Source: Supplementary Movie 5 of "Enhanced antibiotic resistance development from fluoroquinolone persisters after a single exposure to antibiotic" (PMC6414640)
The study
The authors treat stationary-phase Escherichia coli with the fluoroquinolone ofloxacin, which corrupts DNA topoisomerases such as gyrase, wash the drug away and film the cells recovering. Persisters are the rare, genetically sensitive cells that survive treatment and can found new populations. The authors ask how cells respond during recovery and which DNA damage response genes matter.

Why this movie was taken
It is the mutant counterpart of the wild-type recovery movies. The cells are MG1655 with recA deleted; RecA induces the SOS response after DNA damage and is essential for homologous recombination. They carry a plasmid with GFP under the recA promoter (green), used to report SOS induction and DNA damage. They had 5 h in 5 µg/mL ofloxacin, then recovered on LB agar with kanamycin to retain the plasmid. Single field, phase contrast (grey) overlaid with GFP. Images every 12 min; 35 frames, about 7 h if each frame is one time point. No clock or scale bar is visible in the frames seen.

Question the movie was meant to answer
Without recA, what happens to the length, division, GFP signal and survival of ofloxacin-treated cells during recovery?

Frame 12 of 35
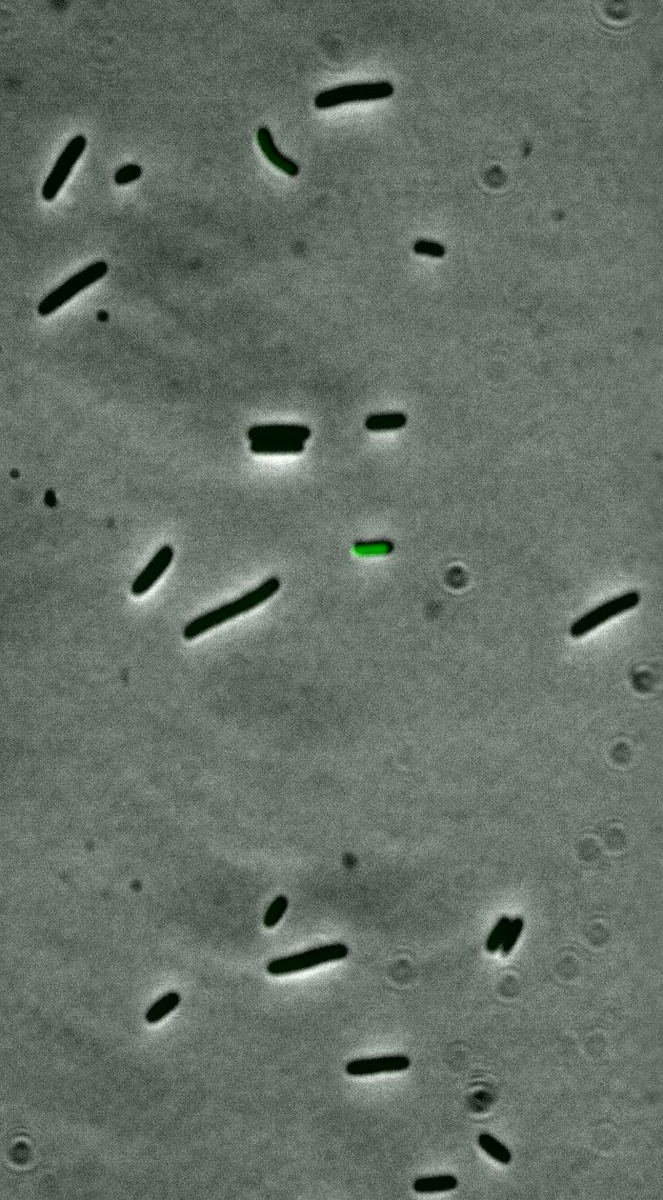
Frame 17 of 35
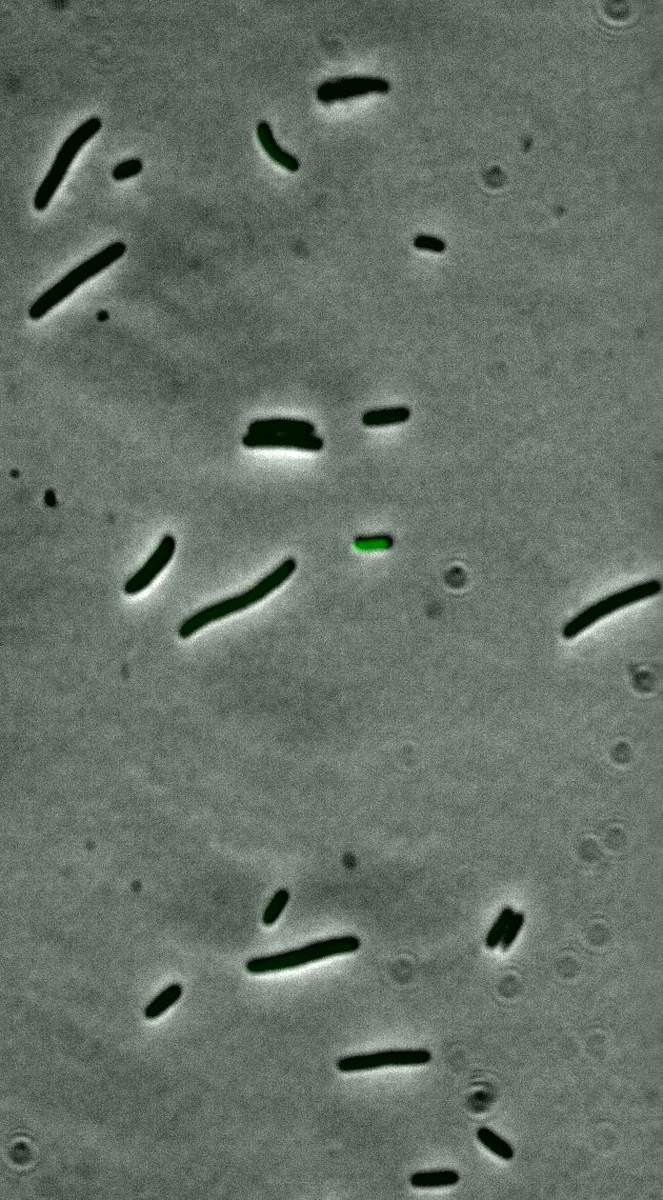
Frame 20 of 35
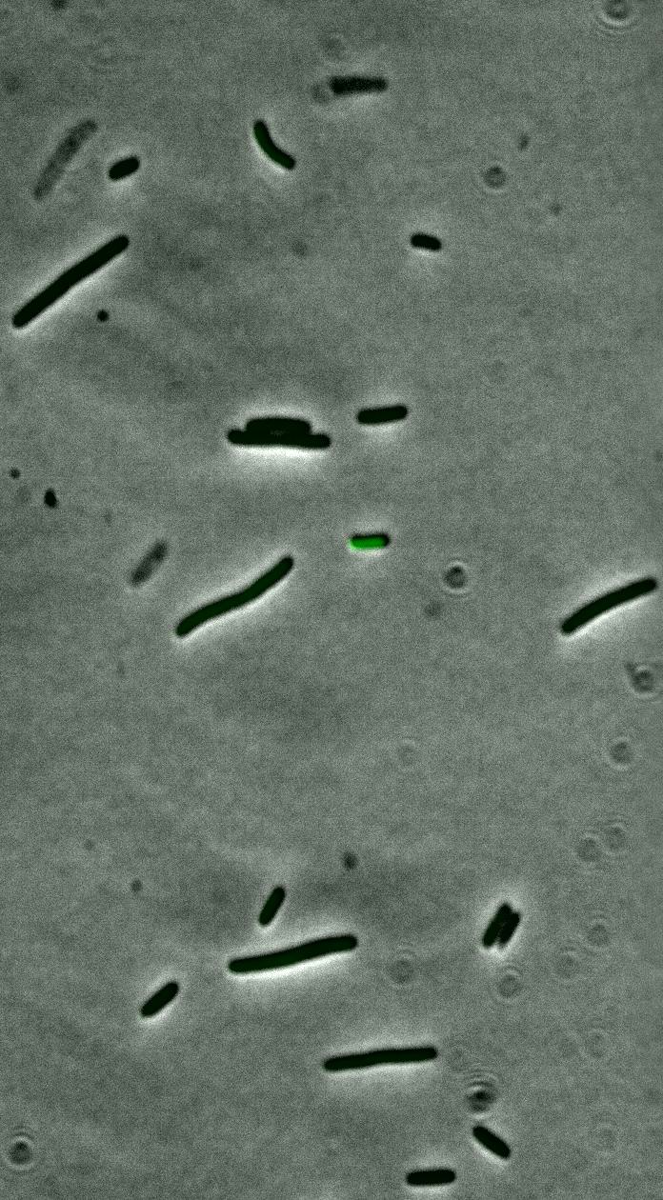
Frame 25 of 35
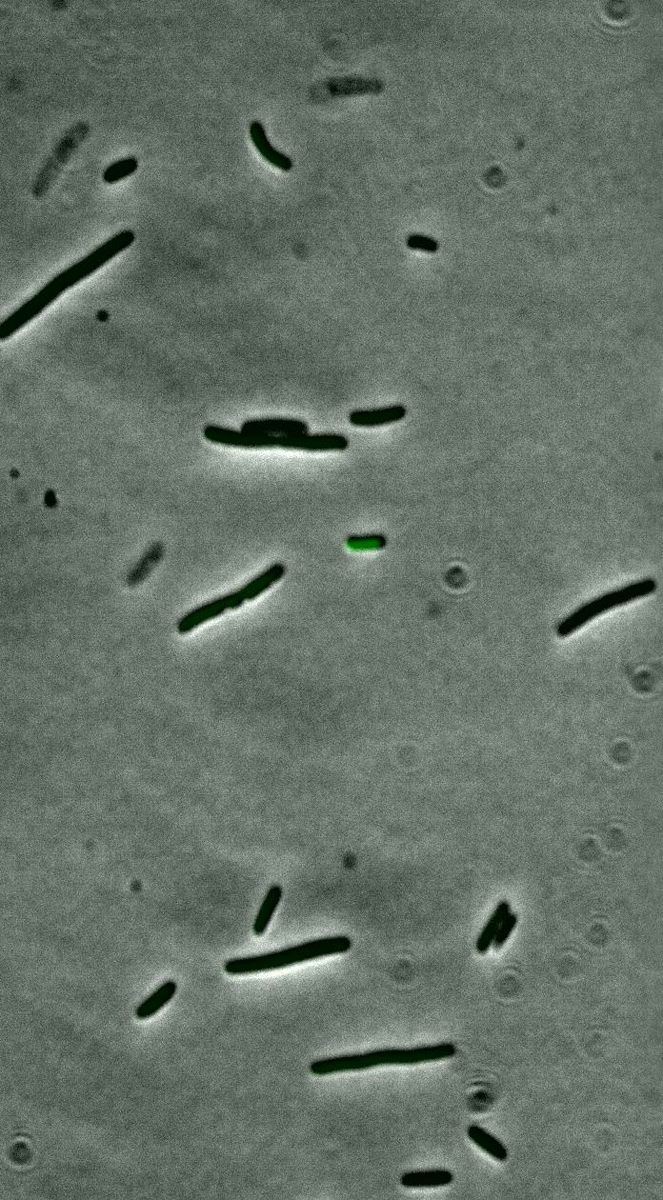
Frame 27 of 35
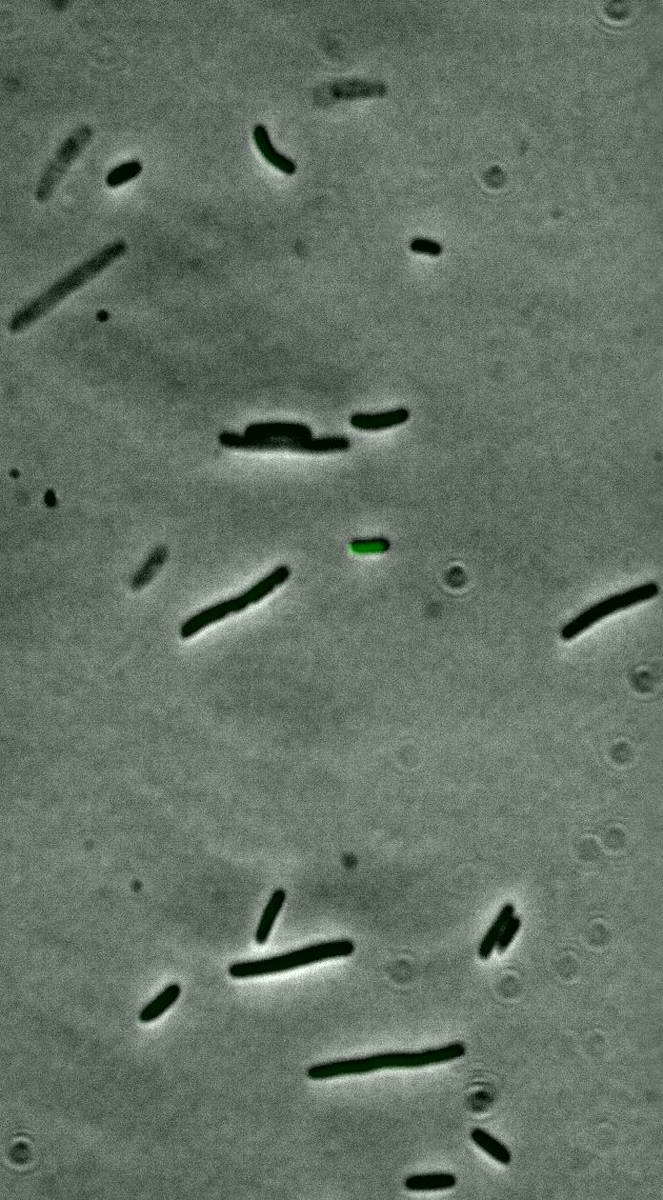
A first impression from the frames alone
Filament seems to add length at a constant, later falling, rate rather than exponentially. Seen: this undivided cell reaches about 6.5 times its starting length. By eye on the contact sheets, it adds similar absolute length per 12 min through the middle of the movie, so its percentage gain falls from about 8% to 2-3% per frame and is lower still at the end. Established: a cell whose DNA template stays fixed while volume rises is expected to move from exponential towards linear growth. Inference: the curve may report a chromosome that cannot replicate, or is being lost, limiting transcription. It would then be an indirect DNA readout from phase contrast alone. Nutrient limitation is unlikely in so sparse a field.

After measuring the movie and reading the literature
Doomed cell's growth slows along an S-curve
A drug-damaged bacterium lacking its main DNA repair protein lengthens about sevenfold without dividing, first exponentially, then by a nearly constant amount per frame, then ever more slowly; 13 of 14 isolated growing cells in the field also grow slower than exponentially, but whether loss or dilution of DNA is the cause was not tested.

Untested first: nothing in this movie labels DNA, ribosomes or RNA polymerase, and there is no replication-arrested control. The cause of the growth curve cannot be decided here.

The observation is confirmed with a correction. The bottom filament elongates 7.3-fold, from 26.7 to 194.4 px, at constant width and without dividing. To frame 15, an exponential fits better than a line. Frames 12-27 fit a line much better than an exponential, and the rate then falls. One logistic curve describes the whole run best, so the linear phase is the middle of an S-curve. Segmentation threshold does not matter, and the same code finds exponential growth in a wild-type filament reaching 392 px.

In this field 13 of 14 isolated growing cells are sub-exponential. The exception counts: cell 21 grows exponentially and speeds up until frame 28. It weakens both a common environmental cause and my earlier idea of a clock shared by all cells, which I withdraw. Pooled over ten cells, time predicts slowing better than length (0.65 v 0.41), but within fast cells the two are poorly separable and halving times vary.

Does dilution of a fixed genome explain it? It predicts a relative rate falling as one over length. The bottom cell's exponent is -1.08, and five of six fast cells lie between -0.5 and -1.4, which favours the reader. Against it, the bottom cell's absolute rate later halves, and four of four slow cells fall much more steeply (-3.7 to -6.0) after lengthening only 1.6-2.1-fold. The plasmid reporter keeps accumulating in the bottom cell, against energy collapse. Dilution plus progressive template loss is my best guess at about 40%; general run-down before death remains a strong rival.

The behaviour is not special to recA: sub-exponential tracks were counted in 6 of 11 and 21 of 45 treated wild-type, 6 of 8 lexA3 and 2 of 5 untreated recA tracks. Those automatic counts are rough.

The paper plots recA lengths in Fig 2c, and in Fig 1c a wild-type non-persister that runs nearly straight and then goes flat. In the passages read it does not analyse curve shape. Supplementary figure images could not be displayed; only legends were read. The nearest paper, PMC11666246, showed drift towards linear growth in replication-arrested E. coli directly. What remains new is modest: a measured S-curve in drug-damaged recA cells with slowing beyond simple dilution in some. A nucleoid label and a recA recB strain would test it.

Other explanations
(1) Pure dilution of a stable template, the reader's literal mechanism: about 20%. For: exponent within -0.5 to -1.4 in 5 of 6 fast cells; linear beats exponential at f12-27. Against: late fall in absolute rate in the bottom cell; exponents -3.7 to -6.0 in 4 of 4 slow cells.
(2) Generic run-down before death (envelope, toxicity, residual drug effect, not template): about 25%. For: many filaments in the field stall, shrink or lose contrast by f27; the same shape in recA+ and lexA3 cells. Against: bottom cell stays dark and its reporter rises.
(3) Shared environment (pad, light, nutrients): about 10%. For: 13 of 14 cells slow in one field; 2 of 5 untreated recA tracks sub-exponential. Against: cell 21 accelerates to f28 on the same pad; colonies and long filaments grow on other pads; authors saw no qualitative laser effect.
(4) Measurement artefact: under 2% (threshold, width and positive-control checks). Remainder: unknown.

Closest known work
Nearest: PMC11666246 (opened; eLife 2024). E. coli arrested for replication (CRISPRi oriC, dnaC2) with one nucleoid grow sub-exponentially, converging towards linear growth by genome dilution; deleting recA makes little difference. Same: undivided filament, falling relative rate, near-linear phase. Differs: intact chromosome, no drug damage, DNA counted. Left as new: only a measured S-curve in ofloxacin-treated recA cells, with a late fall below linear and steep slowing in barely elongated cells.
PMC7104398 (opened by keyword): chromosome-free cells keep expressing plasmid genes; no growth law seen.
PMC10051365 (opened by keyword): nucleoid defects in recombination mutants after breaks; no length kinetics seen.
PMC6414640 (source, opened): length traces without curve analysis.
PMC9927147 (abstract only): single-cell killing kinetics with ciprofloxacin; different readout.

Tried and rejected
Purely linear growth: rejected for logistic at f8-29, f12-27, f12-35. Purely exponential: rejected beyond f15. Threshold, end-offset and width artefacts: rejected. recA specificity: rejected. A clock shared by all cells: withdrawn (cell 21, the two touching pairs, spread of halving times, collinearity). My first count of '10 of 10' used a hand-picked set and is replaced by 13 of 14. Limits: touching or edge cells were cut or excluded; cell 1 gives only 7 points; automatic tracks in other movies often end at a contact or track break, which inflates 'exponential' counts, and were not all inspected by eye; untreated recA tracks are often dividing cells, so 2 of 5 is weak either way. Total dark area in the untreated recA movie was spoilt by uneven illumination before f12.

